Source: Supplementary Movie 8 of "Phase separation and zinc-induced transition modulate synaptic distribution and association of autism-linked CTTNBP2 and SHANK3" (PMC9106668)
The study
The authors examine CTTNBP2, a neuron-specific, cytoskeleton-associated protein linked to autism. They ask how the protein is organised in cells, in solution and in neurons, and whether zinc or autism-linked mutations affect this.

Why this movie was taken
It is the untreated wild-type recording in a set of photobleaching (FRAP) experiments; companion movies use added zinc or copper, or mutant proteins. A living COS1 cell, which has no CTTNBP2 of its own, expresses wild-type CTTNBP2 tagged with GFP (green, the only marker). The paper calls the bright GFP bodies condensates. Single panel, single confocal plane, 37 °C. By the methods, 15 scans precede a 5 ms, 488 nm laser pulse on a small spot, then 385 images follow, 860 ms apart. The file has 200 frames and no printed clock, so the real time per movie frame is unsure; its square format also differs from the image size in the methods. Scale bar 10 µm.

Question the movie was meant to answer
What happens over time to the GFP signal at the bleached spot, and what does this say about how mobile the protein is?

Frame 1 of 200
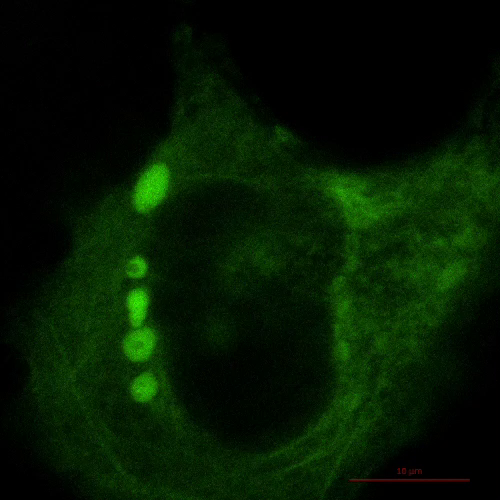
The COS1 cell has sorted GFP-CTTNBP2 into two main pools: dense condensates and a dilute cytoplasmic pool. Five condensates, roughly 2 to 4.5 µm long, line one flank of the nucleus, which largely excludes the protein. Faint strands in the outer cytoplasm and curving around the nucleus suggest that some CTTNBP2 lies along cytoskeletal fibres. This would fit its known binding to microtubules and cortactin, though no second marker identifies them here.

Condensates of this kind are generally held together by many weak contacts between proteins, and their molecules may exchange freely or be locked in place. Their outlines cannot tell us which. Most are smooth and rounded, as surface tension would produce, but one is pear-shaped with a waist, perhaps two bodies that joined without fully relaxing. Two have dimmer cores, so the protein is unevenly packed or surrounds something that excludes it. One small laser spot would not readily explain both cores, so they are probably native structure, and the cell appears to be in its unbleached state.

The laser will destroy GFP fluorescence in a small spot without removing the protein. Signal can then return only if unbleached CTTNBP2 moves in, either from the rest of the same condensate or from the cytoplasm.

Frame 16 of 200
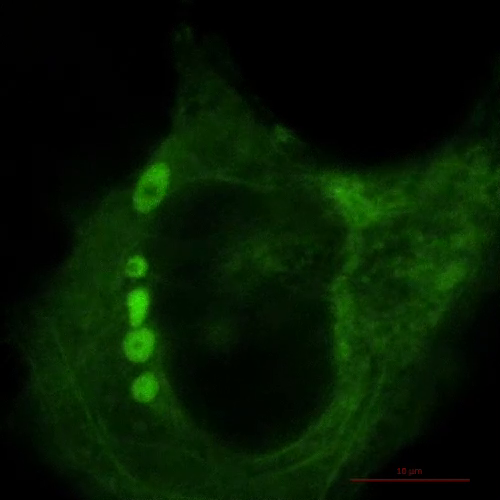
The laser has now destroyed GFP fluorescence in the middle of the largest condensate, beside the upper end of the nucleus. This condensate was evenly filled through frame 15. In frame 16 it has a dark spot, about 1.6 µm wide at half depth and slightly off-centre, inside a still-fluorescent rim. The spot has lost a little over half its signal. The outline is essentially unchanged, so the pulse darkened the tag without visibly dispersing the body. Bleaching straight after 15 frames matches the 15 scans in the methods and fits one movie frame per scan.

A distinct spot means that bleached and unbleached CTTNBP2 had not fully mixed by the time of this scan. The rim is also about 15% dimmer than before, with the loss shading off toward the far end of the body. Stray laser light or some early exchange could cause this; one frame cannot separate them. Either way, the section of the body in view has lost over a quarter of its fluorescence, so even complete internal mixing could not restore the original brightness.

The other four condensates keep their positions, shapes and brightness, including the two dim cores. Those cores predate the pulse, which supports their being native structure, and the unbleached bodies serve as internal controls for general fading.

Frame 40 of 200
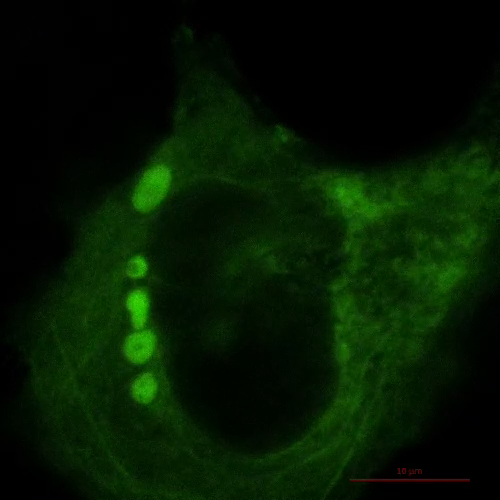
Unbleached CTTNBP2 is entering the bleached spot, so much of the protein in this condensate is not locked in place. Corrected for general fading, the spot climbs from about 46% of its pre-bleach brightness at frame 16 to 57% at frame 20, 67% at frame 28 and 71% at frame 40. Recovery is fast at first, then tapers, with a half-time near 6 s if each frame is one scan. This is expected for diffusion slowed by repeated binding and release.

By frame 40 the dark spot can no longer be seen, but it is not fully refilled. Before the pulse the centre of this body was its brightest part; now it is only about level with the rim.

The rest of the same condensate is the nearest source. In half-bleached condensates, internal mixing dims the unbleached side as the bleached side recovers (PMC9758202). Here the rim does not clearly dim, and the whole section in view gains about a tenth of its original signal. Some fluorescent protein has therefore probably come from above or below the plane or from the cytoplasm, although a small part could be GFP recovering by itself (PMC4169462).

The native dim cores persist in the two neighbours while the bleached hole fills. If their protein is equally mobile, something must maintain those cores, perhaps excluded material. The struck body stays oval and the pear stays waisted, so mobile molecules have not meant rapid rounding; surrounding structures may constrain them.

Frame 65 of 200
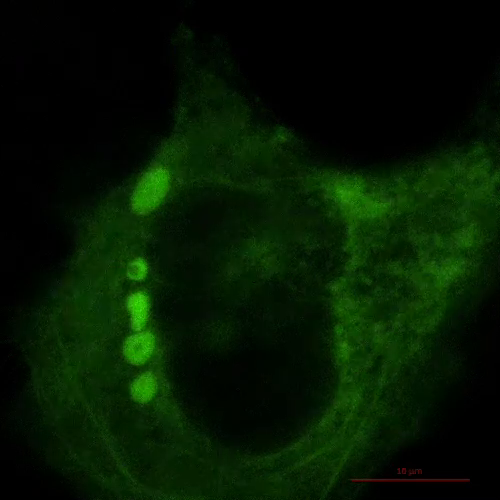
CTTNBP2 continues to refill the struck condensate, but much more slowly. The bleached site rises only from about 71% to 75% of its pre-bleach brightness after correction for fading. The centre regains slightly more of its former lead over the rim, but stays well short of it. No hole is visible, yet the site is still the part with the largest loss. A quick phase followed by a slow one suggests that some CTTNBP2 moves freely while some is held longer, or that supply from outside is slow.

The oval still looks dimmer than the pear-shaped neighbour and does not visibly catch up. It was already dimmer than the pear before the pulse, so that comparison alone cannot show incomplete recovery.

The pear and the body just below it remain distinct though almost touching, and the waist persists. Molecules can thus move within a condensate without neighbours merging on this timescale. The dim cores also persist. The oval and the topmost small body each slide about 0.2 µm the same way along the nuclear edge, so whole bodies can move independently of the exchange inside them.

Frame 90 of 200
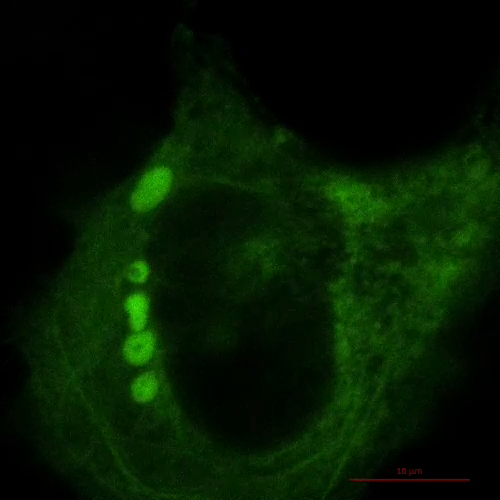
CTTNBP2 in the struck condensate is close to a plateau. The bleached site gains only about 3% of its pre-bleach brightness, reaching roughly 78%, and the rim brightens by a similar amount. A slow supply from the cytoplasm to the whole body could do this, but so could a slight change in the optical section. A dilute pool delivers few fluorescent molecules to a large, dense body, so slow resupply is plausible. The bleached site remains dimmer, relative to its starting level, than the ends of the same body. Some CTTNBP2 there is therefore probably exchanging slowly or not at all.

The oval turns about 5 degrees and wanders back by about 0.2 µm. The topmost small body slides a further 0.2 µm toward the pear.

The pear keeps its waist and stays distinct from the body below, and the two dim cores persist. Long-lived cores are hard to explain by random uneven packing if this protein mixes as it does in the oval, so excluded material or a less mobile shell is more likely. The outer cytoplasmic strands change slightly in course and sharpness, through either fibre movement or focus drift.

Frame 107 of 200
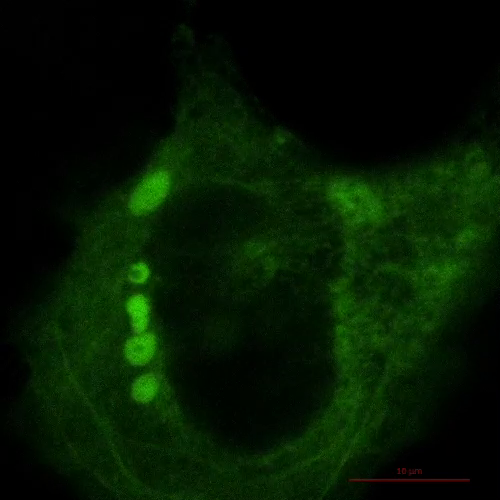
CTTNBP2 in the struck condensate remains at its plateau. The interior is still evenly filled, and the oval has not visibly caught up with the pear, so exchange with the cytoplasm still adds nothing detectable in about 15 s at one frame per scan.

The condensate itself shifts slightly, by roughly 0.3 to 0.4 µm along the nuclear edge toward the row of smaller bodies, which move less. It keeps its oval outline, so it is probably being carried by cytoplasm or cytoskeleton rather than deforming or flowing. Movement of the whole body is thus separate from the faster molecular mixing inside it. The smaller bodies stay distinct, with the waist and dim cores intact.

On the opposite side of the nucleus, the dense cytoplasmic patch becomes more ring-like around a dim centre. Material that excludes CTTNBP2, perhaps an organelle, may have moved into the plane, but a small focus change could also reveal it.

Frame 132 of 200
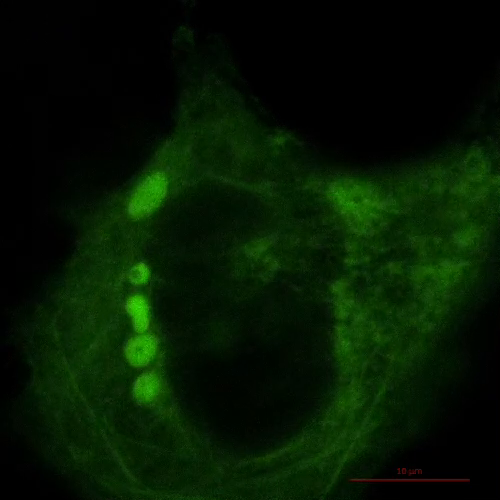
CTTNBP2 in the struck condensate holds its plateau: the interior stays even, with no clear gain on its unbleached neighbours over about 21 s at one frame per scan. The bodies themselves are being gently moved. The oval slides about 0.3 µm further in the direction it was already going, away from the nucleus, and tilts a few degrees before swinging back more upright. The pear's lower lobe swings a little toward the nucleus while its waist remains. The rest of the cell barely shifts, so these are real movements of the bodies. Such small turns with little change of form suggest pushing by cytoplasm or cytoskeleton, rather than fusion or relaxation.

Both dim cores keep about the same contrast. The one in the topmost small body lies on the flank facing away from the nucleus, where only a weak rim separates it from the cytoplasm. CTTNBP2 is not filling it, even though the protein exchanged within seconds in the oval.

Strands along the upper nuclear edge and in the lower cytoplasm look somewhat sharper over the same interval. A small focus change could do this, so it need not mean new CTTNBP2 binding to fibres.

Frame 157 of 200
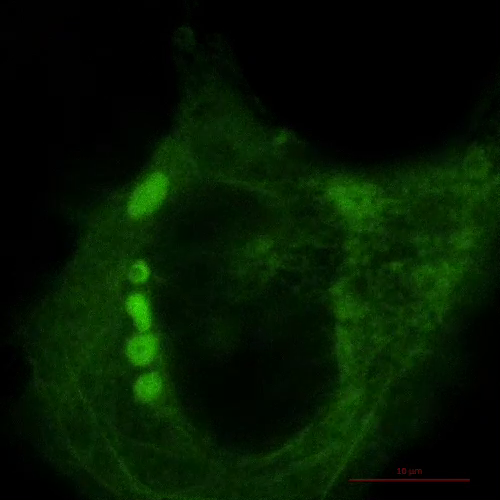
CTTNBP2 in the struck condensate remains at its plateau. The oval is evenly filled and still shows no lasting gain on its neighbours over about another 21 s at one frame per scan. It drifts roughly 0.2 µm further from the nucleus until about frame 145, then comes back, ending almost where it began the interval. The lowest small body moves about 0.2 µm toward the nucleus. The condensates are thus being jostled separately.

The topmost small body keeps its off-centre dim core on the flank facing away from the nucleus, bordered there by only a weak rim. A persistent pocket fits material that excludes CTTNBP2, such as a vesicle, though nothing here identifies it. The core in the body below the pear persists too.

The pear leans slightly further toward the nucleus, but its waist is unchanged, and it has not rounded up or joined the body below. Across the nucleus, the dim centre of the ring-like patch becomes fainter without disappearing while the outer strands soften, so focus drift could explain both.

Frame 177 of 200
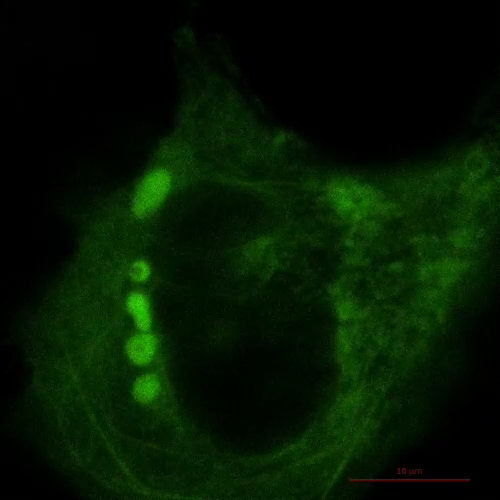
CTTNBP2 in the struck condensate stays at its plateau: the oval is evenly filled and still slightly dimmer than the pear, with no visible gain over about 17 s at one frame per scan. The fast redistribution finished long ago, and any net resupply from the cytoplasm remains too small to see.

The condensates keep moving as whole bodies. The oval reverses its earlier slide, moving about 0.4 µm toward the nucleus and away from the row of smaller bodies, in small forward and backward steps. The lowest body edges about 0.2 µm away from the nucleus. Their differing directions, while the rest of the cell holds still, rule out simple stage drift and fit local pushing or pulling by cytoplasm or cytoskeleton. The reversal also argues against one steady transport direction.

The pear keeps its waist and its tilt, with no sign of rounding up, and stays separate from the body below. Both dim cores persist. Cytoplasmic strands and a small ring near the far cell margin look sharper, but focus could explain this without new CTTNBP2 binding.

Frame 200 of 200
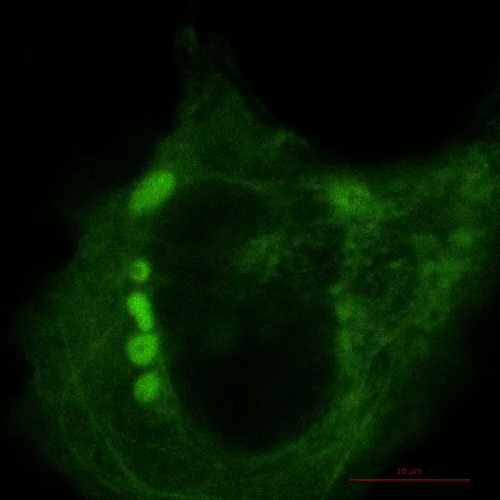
CTTNBP2 in the struck condensate ends the movie at its plateau: the oval is evenly filled and still has no clear gain on its unbleached neighbours. It rotates by about 13 degrees, roughly 8 of them in the first eight frames of the interval and most of the rest in the last few, while remaining elongated. The whole body is therefore probably being turned by cytoplasm or cytoskeleton, though a change of optical section could contribute. The pear keeps its waist, no bodies fuse, and both dim cores remain, the topmost fainter and off-centre.

Overall, much of the wild-type CTTNBP2 in this condensate is mobile: the bleached site rose from 46% to 71% of its original brightness within about 21 s of the pulse and has stayed near 78% since about frame 90. Recovery is incomplete. The loss is still greatest where the laser struck and smallest at the end farthest from it, so some protein probably exchanges very slowly or not at all. The condensates' shapes and separateness last throughout. Molecules evidently rearrange without the body relaxing to a sphere, so its material may be viscous or gel-like, or externally constrained. How much of the return came from the cytoplasm stays open; bleaching a whole condensate would test that more directly.

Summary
The COS1 cell holds wild-type GFP-CTTNBP2 in two main pools: dense condensates and a dilute cytoplasmic pool, with faint strands that probably follow cytoskeletal fibres. Five condensates line one flank of the nucleus, which largely excludes the protein. Times below assume one movie frame per 860 ms scan, which bleaching straight after frame 15 supports but does not prove.

The laser darkened a spot about 1.6 µm wide inside the largest condensate without dispersing it (frame 16). The spot fell to 46% of its earlier brightness and the rim to about 85%. Unbleached CTTNBP2 then moved in. Corrected for fading, the spot reached 67% by frame 28 (10 s after the bleach) and 71% by frame 40 (about 21 s), when it could no longer be seen.

Refilling then slowed, to 75% at frame 65 and about 78% at frame 90, and showed no further net gain through frame 200 (about 158 s after the bleach). The condensates slid and turned slightly but did not fuse or round up, and two unbleached bodies kept dim cores. Molecules therefore exchange much faster than the bodies reshape.

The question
The bleached spot refills quickly at first, with a half-time near 6 s, then slows and levels off short of its starting brightness. Much of the wild-type CTTNBP2 in this condensate is therefore mobile, not locked in place. Roughly 60% of the lost signal returns to the spot.

Recovery is incomplete. The interior looks even from frame 40, but the centre had been the brightest part before the pulse and does not fully regain that lead. The remaining loss is still greatest at the bleached site, so part of the protein probably exchanges slowly or not at all. The whole body also lost fluorescence to the laser, so the spot alone does not give a clean immobile fraction.

The source is only partly resolved. The rim does not clearly dim as the spot fills, and the section in view gains about a tenth of its original signal, mostly in the first 20 s. Some protein therefore probably enters from above or below the plane or from the cytoplasm, alongside mixing within the body. Spontaneous recovery of GFP can add to such curves. It is probably a small part here: in the companion zinc movie the bleached hole stays obvious to the last frame, its spot rising only from about 50% to 57%. That comparison also suggests lower mobility with zinc, though it is one cell each. By itself this movie says nothing about zinc or mutations.

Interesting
Two unbleached condensates contain dim cores from frame 1 to frame 200. The topmost one lies on the flank facing away from the nucleus, with only a weak rim. They may enclose a vesicle or other material that excludes CTTNBP2, or have a less mobile shell. I am confident the cores persist, but not of their cause. Z-stacks, membrane dye and correlative electron microscopy would test this, as would bleaching the shell.

The pear keeps its waist and stays separate from the body almost touching it, although molecules exchange quickly in the oval. The material could be viscous or gel-like, or held by cytoskeleton. I am fairly sure of the lasting form, unsure of the reason. Longer recordings, actin or microtubule disruption, and bleaching one lobe would help.

The condensates move as whole bodies while the rest of the cell shifts by less than 0.1 µm. The oval slides about 0.9 µm along and away from the nuclear edge by about frame 145, then partly returns. The topmost small body goes about 0.6 µm the same way along the row and also partly returns, while the lowest stays at its level. They could be tethered to perinuclear fibres that shift or pull, but one cell makes this tentative. Surveying many cells with tubulin and actin labels, then adding nocodazole or latrunculin, would test it.

